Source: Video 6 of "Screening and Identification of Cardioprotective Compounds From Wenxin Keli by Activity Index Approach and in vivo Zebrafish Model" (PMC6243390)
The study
The authors treat transgenic zebrafish larvae with terfenadine, a hERG channel blocker used here as a drug-induced arrhythmia model, and test how Wenxin Keli (WXKL), its fractions and its compounds act on the heartbeat.

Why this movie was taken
It is one of six videos giving a side and a "vertical" view of the heart in normal, terfenadine and WXKL groups; this is the vertical view of the WXKL group. The larva is Cmlc2-GFP, with GFP (green) only in the myocardium. From the text, treated larvae received 6 µM terfenadine together with WXKL material from 48 h post-fertilization and were filmed at about 72 h by widefield fluorescence; the WXKL dose for this video is not stated. Single panel. The methods give 10 or 20 frames per second and 100 images per recording, but which rate applies here, and the playback speed, are not stated; some frames are repeats. No clock or scale bar.

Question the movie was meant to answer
How does the heart beat, in rate and regularity, in a larva given terfenadine together with WXKL?

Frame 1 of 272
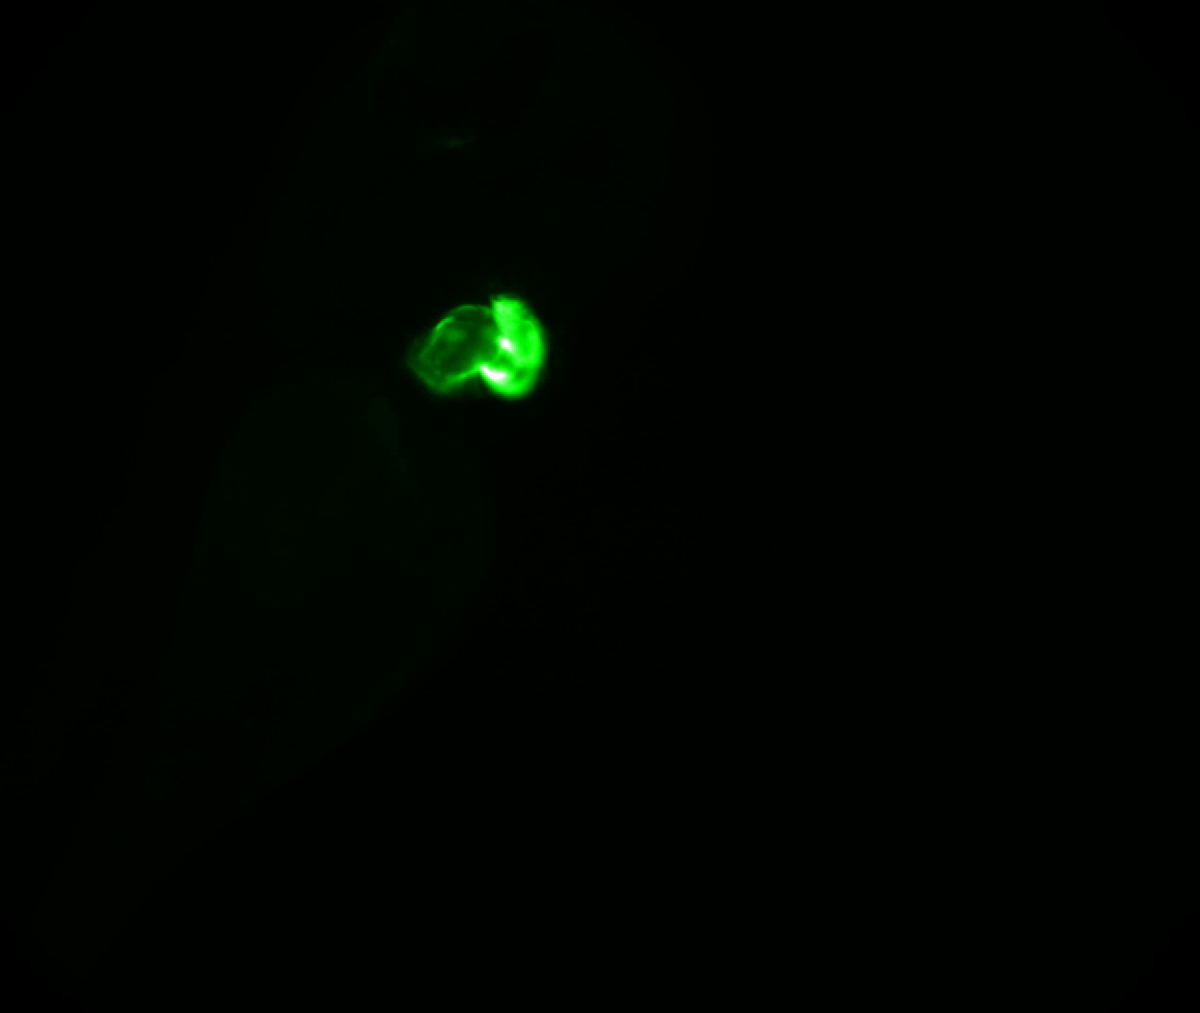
The myocardium of a larval zebrafish heart is labelled here, because cmlc2 drives GFP only in cardiac muscle. At about 72 h the heart has two chambers. The large, dim, thin-walled sac is most likely the atrium. The compact, brighter chamber is most likely the ventricle, whose thicker muscle packs more GFP into the light path, and its blunt end probably leads to the outflow tract. The brightest patches lie where the chambers meet, near the atrioventricular canal, probably where folded walls overlap.

Normally, pacemaker cells at the venous inflow start each beat. Excitation crosses the atrium, slows at the canal [PMC8558220], then spreads through the ventricle, so the atrium fills the ventricle before the ventricle ejects. Each myocyte must repolarise before it can fire again, partly through the hERG-type potassium current. Terfenadine blocks that current. In other zebrafish work, hERG block lengthens the ventricular action potential until only every other atrial beat drives the ventricle (2:1 block) [PMC7844309]. The test is whether this heart, also given WXKL, keeps a regular, one-to-one rhythm.

Now the atrium looks contracted rather than full: its wall folds inward beside the canal and hazy myocardial signal overlies the lumen, as shortened, thickened muscle would produce. One frame cannot confirm the phase, rate or rhythm, or show whether the ventricle will answer.

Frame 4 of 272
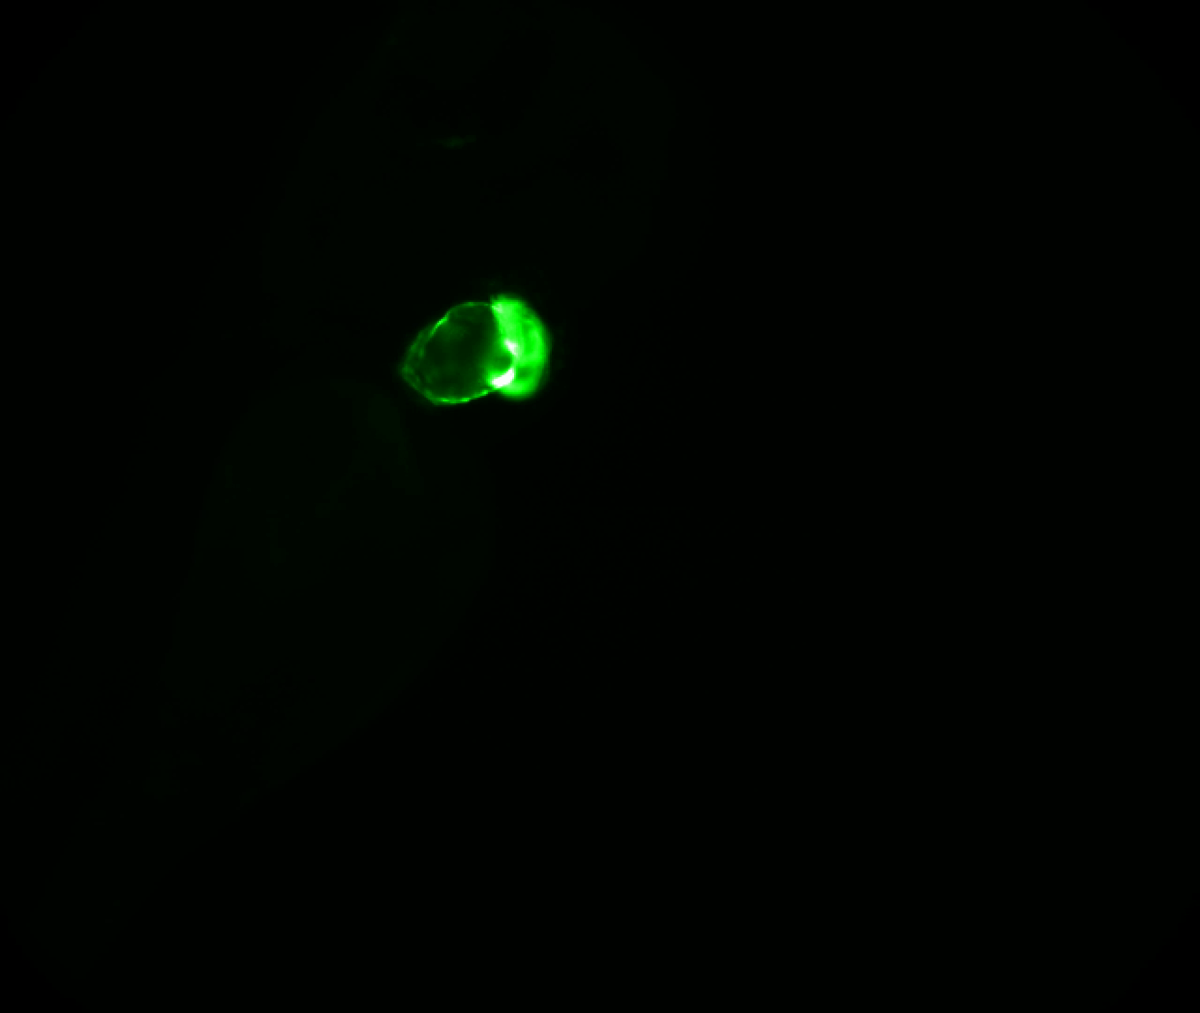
The atrium is relaxing and filling. The inward-curved stretch of its wall beside the atrioventricular canal swings outward and the chamber rounds up. Much of this happens in the first step, then expansion slows, as expected when a compliant wall approaches its limit. The myocardium is drawn into a thinner rim around a darker lumen, probably because the same muscle now covers a larger blood volume.

The ventricle enlarges at the same time. Its outer wall moves outward and its outline grows by about 8%, so it is in diastole, probably holding blood the atrium has just delivered. The bright canal muscle swings toward the ventricle, which shortens the distance from canal to outer wall but does not mean the ventricle is contracting. Because the chamber is growing, its shortening cannot be what draws the canal over; the relaxing, swelling atrium more likely moves it.

Both chambers are therefore relaxed together. No ventricular ejection has yet followed the atrial contraction that was ending at the start, but this is only part of one cycle.

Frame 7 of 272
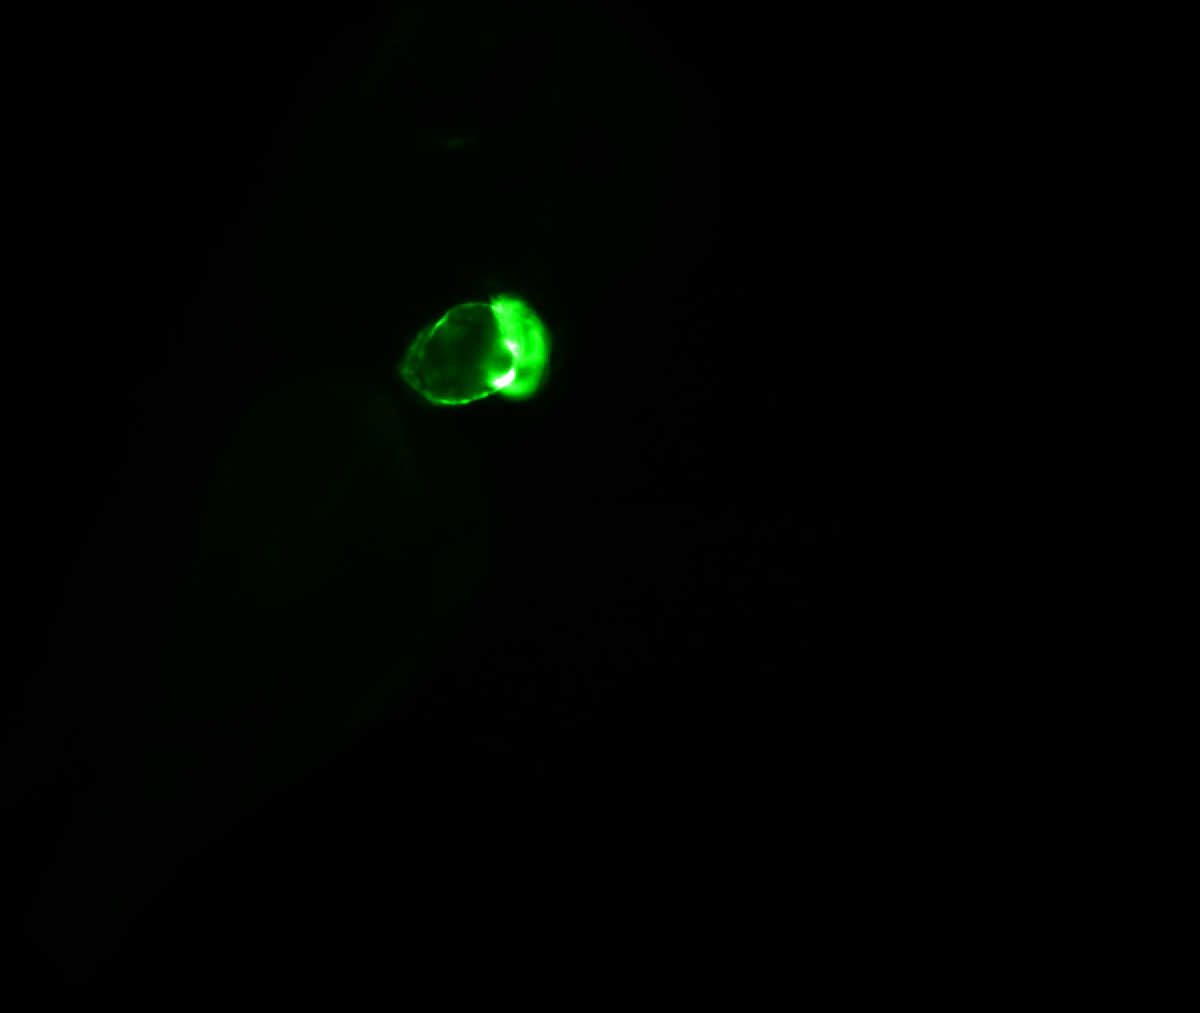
The heart barely moves over this interval. The atrium stays full behind its thin rim of myocardium, the canal muscle nearly holds its place, and no contraction starts in either chamber. This supports the earlier reading that atrial expansion was running out: the wall is probably near its passive limit, or venous inflow has slowed because the pressures are nearly equal.

The ventricle also stays large, with its outer wall still pushed out, so this is a shared diastole rather than the end of a ventricular contraction. It received blood after the last atrial beat, yet it has not ejected although the atrium has relaxed completely. That raises the possibility that the beat failed to excite the ventricle, as expected if hERG block slows repolarisation enough to leave it refractory. A contraction missed between images remains possible after only one beat.

Some frames are repeats, so the pause cannot be timed here.

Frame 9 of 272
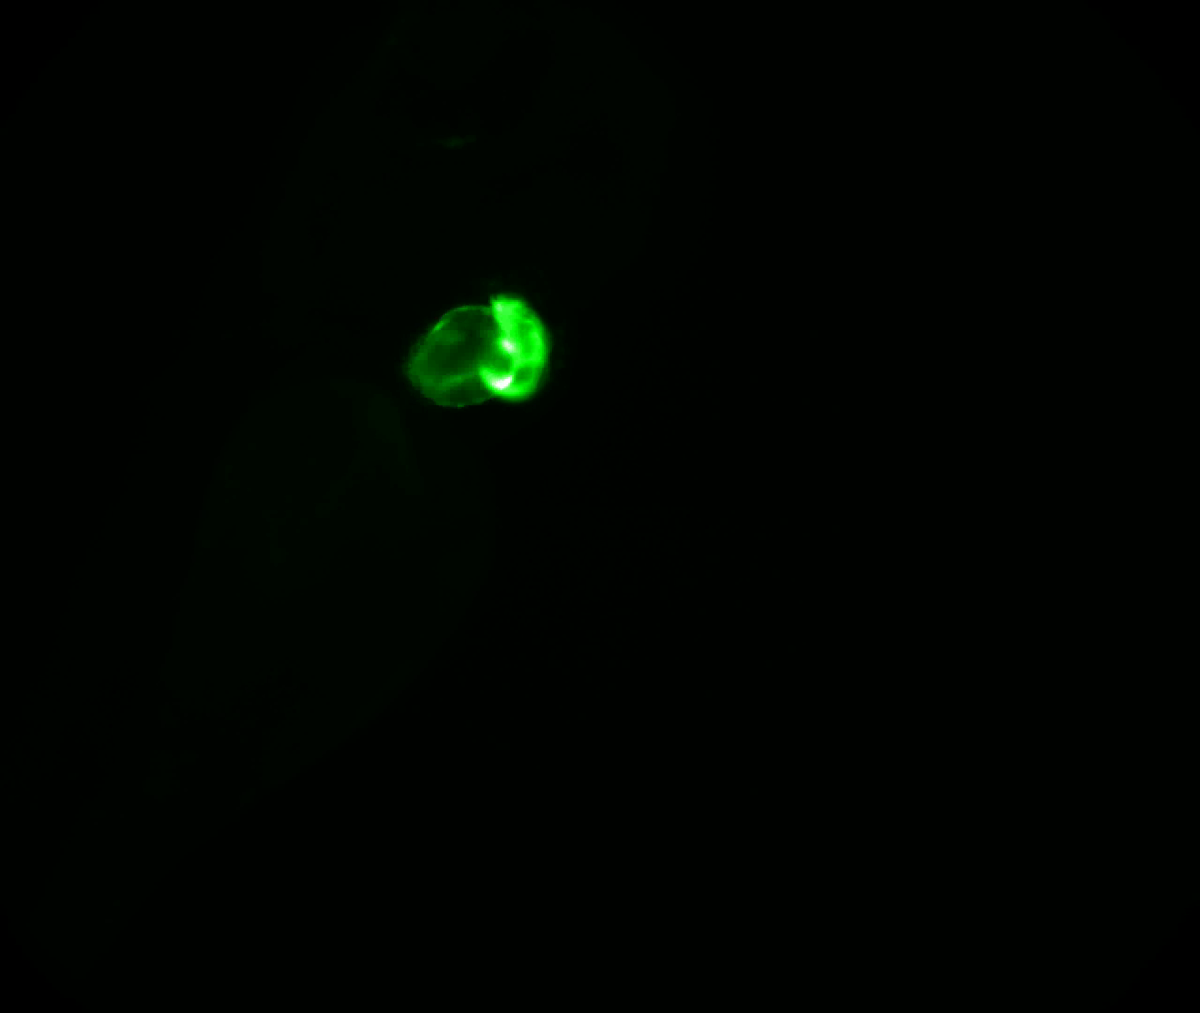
The atrium has begun to contract. The wall at its far end, away from the ventricle, pulls inward, and its sharp rim gives way to broader, more diffuse myocardial signal across the chamber. Shortening myocytes would thicken the wall and put more GFP over the lumen. A new band across the atrium, running toward the canal, is the canal-side wall already folded inward. The old outline persists beneath it, probably because one slow exposure caught the wall both before and after it moved, so the contraction starts quickly but emptying cannot be measured here.

The canal muscle swings back toward the atrium. The ventricle, already large, changes little and expands only slightly further, as if this atrial beat tops up a chamber that has not ejected since the previous one. Darker spaces show within its wall signal, which fits a filled chamber.

Pacemaker excitation has therefore probably reached the atrium. Whether it conducts to the ventricle, which hERG block could prevent, depends on a ventricular contraction not yet seen.

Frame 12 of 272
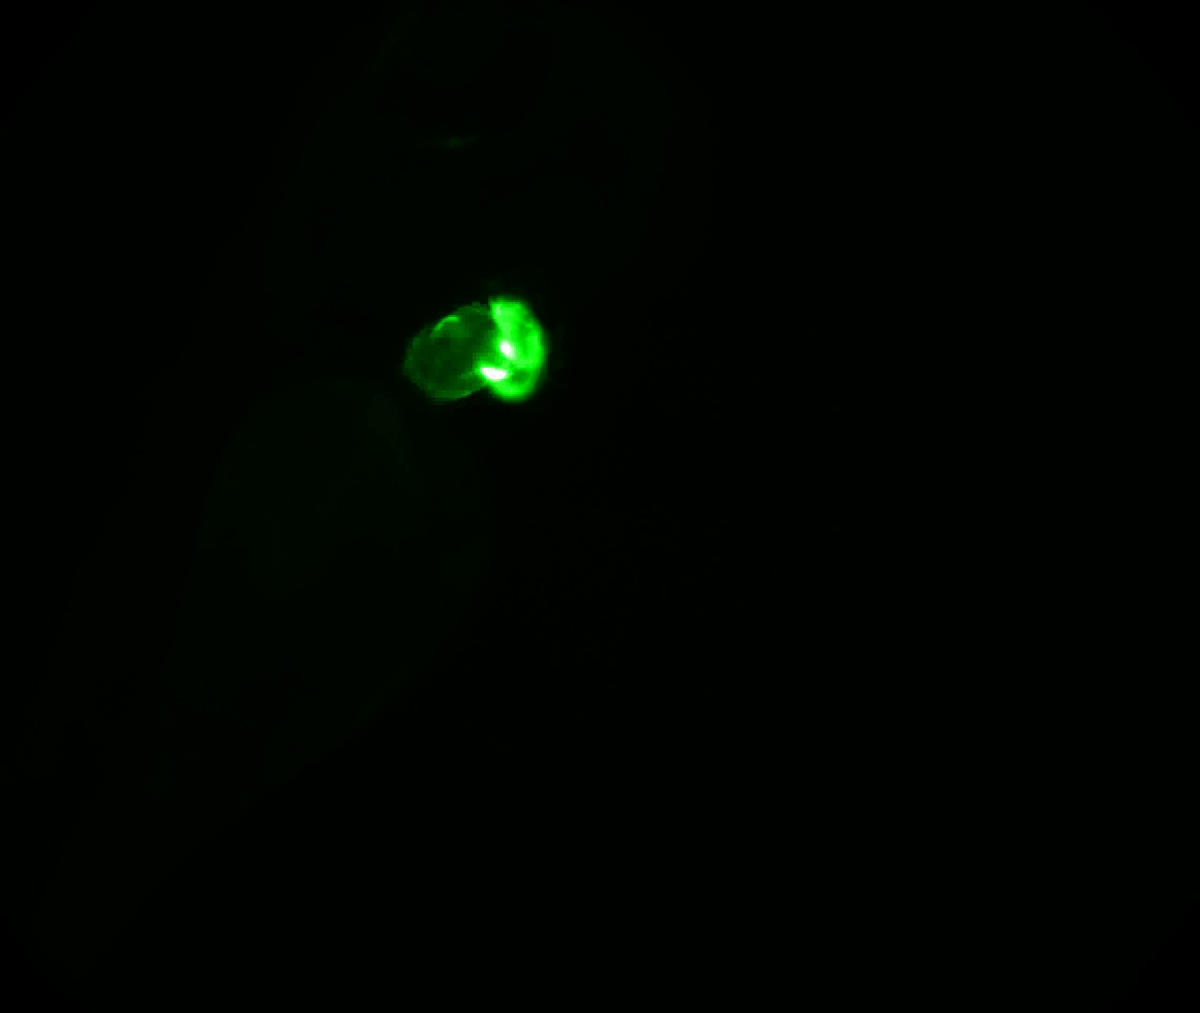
The ventricle contracts, so this atrial beat has been answered. Its outer wall pulls inward, most clearly along the shoulder away from the canal, its lower border rises, and its outline shrinks by about 6%. This is the first ejection since the recording began. The atrial contraction ending at frame 1 was followed by ventricular expansion instead, so the ventricle has responded to one of two atrial beats.

The atrium is already past its strongest contraction. A faint inward strip of canal-side wall overlaps a lower border that is swinging outward again, which fits one exposure spanning the end of contraction and the start of refilling. Emptying therefore cannot be judged from this view.

At the canal, the two bright muscle masses move closer together and the dim notch between them largely fills in. Ventricular shortening probably packs this muscle together, and canal myocytes may contract as the delayed excitation passes. In other zebrafish work this region conducts slowly [PMC8558220], and blood can flow back through it before valves form [PMC2773122]. Two beats are too few to tell alternation from chance.

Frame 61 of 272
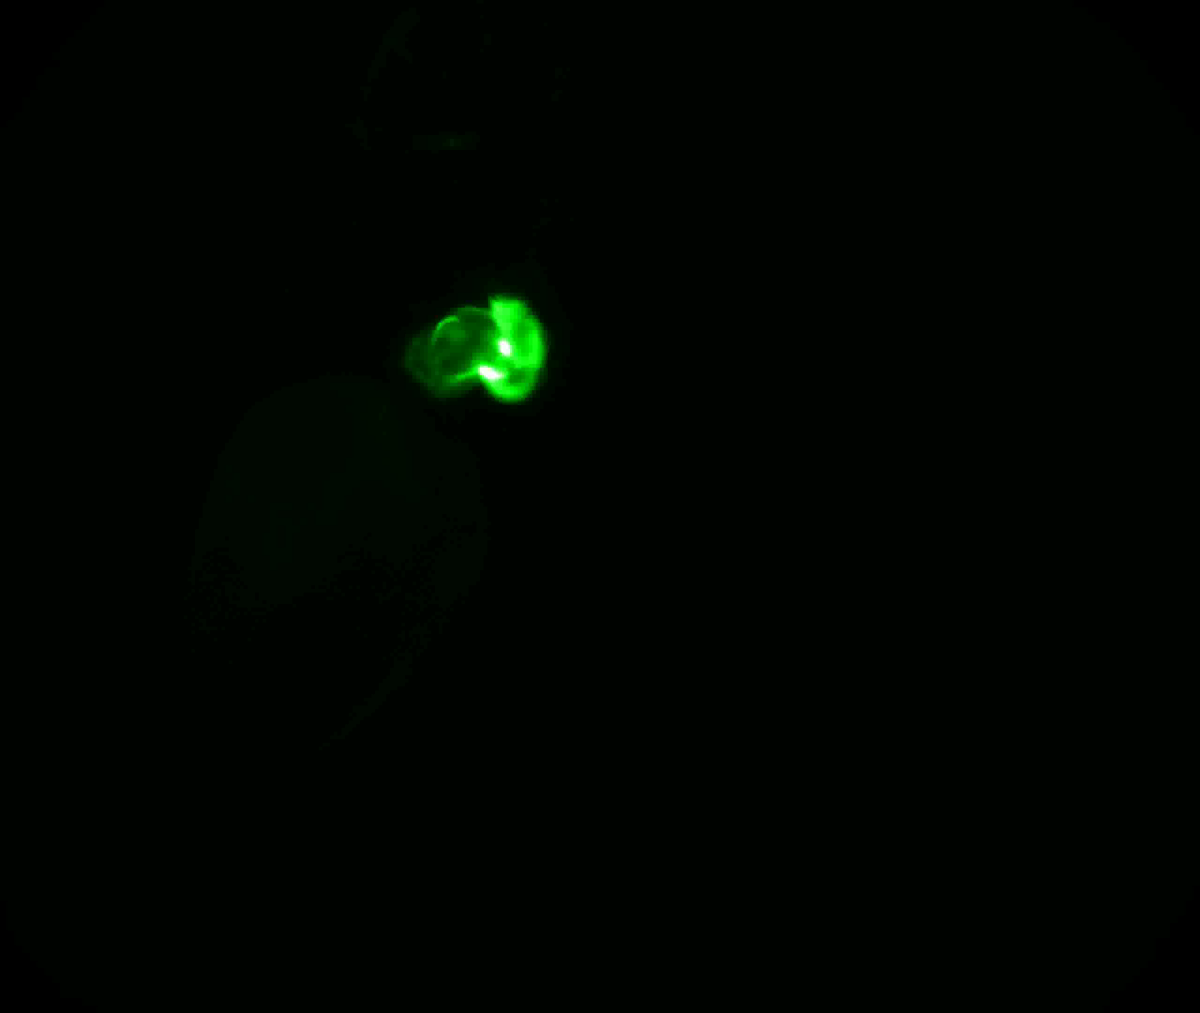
The heart is still cycling, but its ventricle is answering only every second atrial beat. The atrium is now strongly contracted, with its wall drawn in at the far end and along the canal side, where it trails as an inward-curved strip from the bright canal muscle. The faint rim left outside may be out-of-focus wall or motion within the exposure.

The atrium has contracted four more times, near frames 23, 34, 47 and 60. After the contractions near 23 and 47 the ventricle expands and stays large through the next atrial filling. After the one near 34 it shrinks and stays small until the next atrial contraction, and it is shrinking again now. This alternation fits 2:1 block. A ventricle still refractory from its last beat, as hERG block would favour, could produce it, as could conduction failing at the canal; GFP reports movement, not excitation.

The canal muscle swings toward the ventricle at every atrial filling, whether the ventricle is large or small, so that swing follows the atrium and cannot be used to count ventricular beats. Peak filling and GFP distribution give no sign of progressive dilation.

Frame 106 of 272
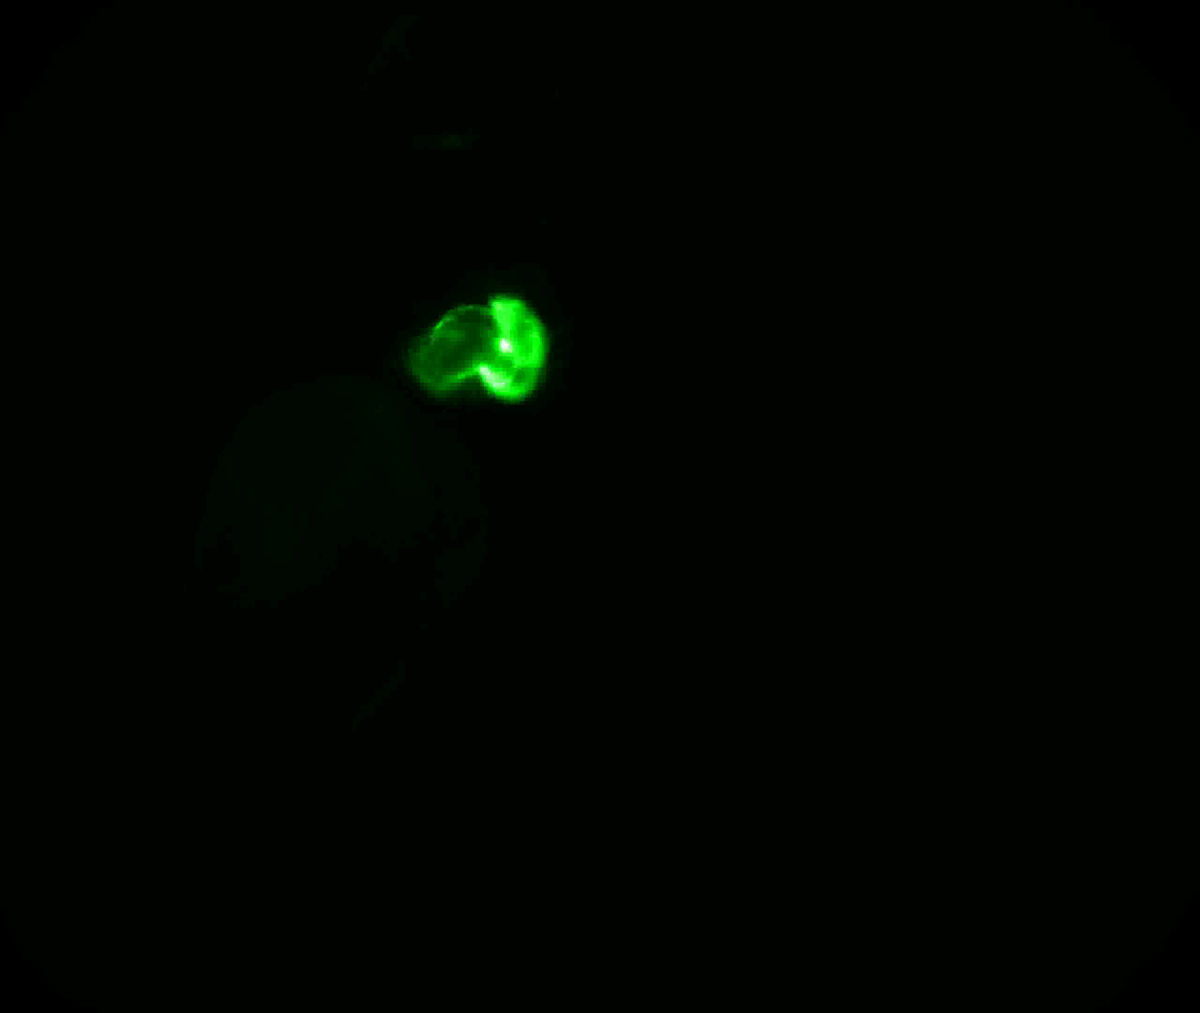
The heart keeps the same alternating pattern, with no sign of deterioration. The atrium fills quickly, stays distended for much of each cycle, then contracts, reaching much the same outline as before. Its myocardium therefore keeps its passive compliance and still shortens.

The current view catches atrial contraction under way: the canal-side wall has already folded inward, while the far wall is blurred and less retracted than before. This is probably an earlier phase rather than a weaker beat, since a fully contracted state occurs just before this filling.

The ventricle finishes the ejection seen in the last view and remains small until the atrial contraction near frame 70, which it does not answer; instead it enlarges. It ejects after the contraction near 82, then again expands without ejecting after the one near 95. It now enters the current atrial contraction already full. A dark space inside the ventricle near the canal is clearest during atrial contraction and fades most when the ventricle is small, which fits a blood-filled space closing at ejection, although sliding muscle could mimic it. The alternation is now too consistent to be chance, so 2:1 block is likely.

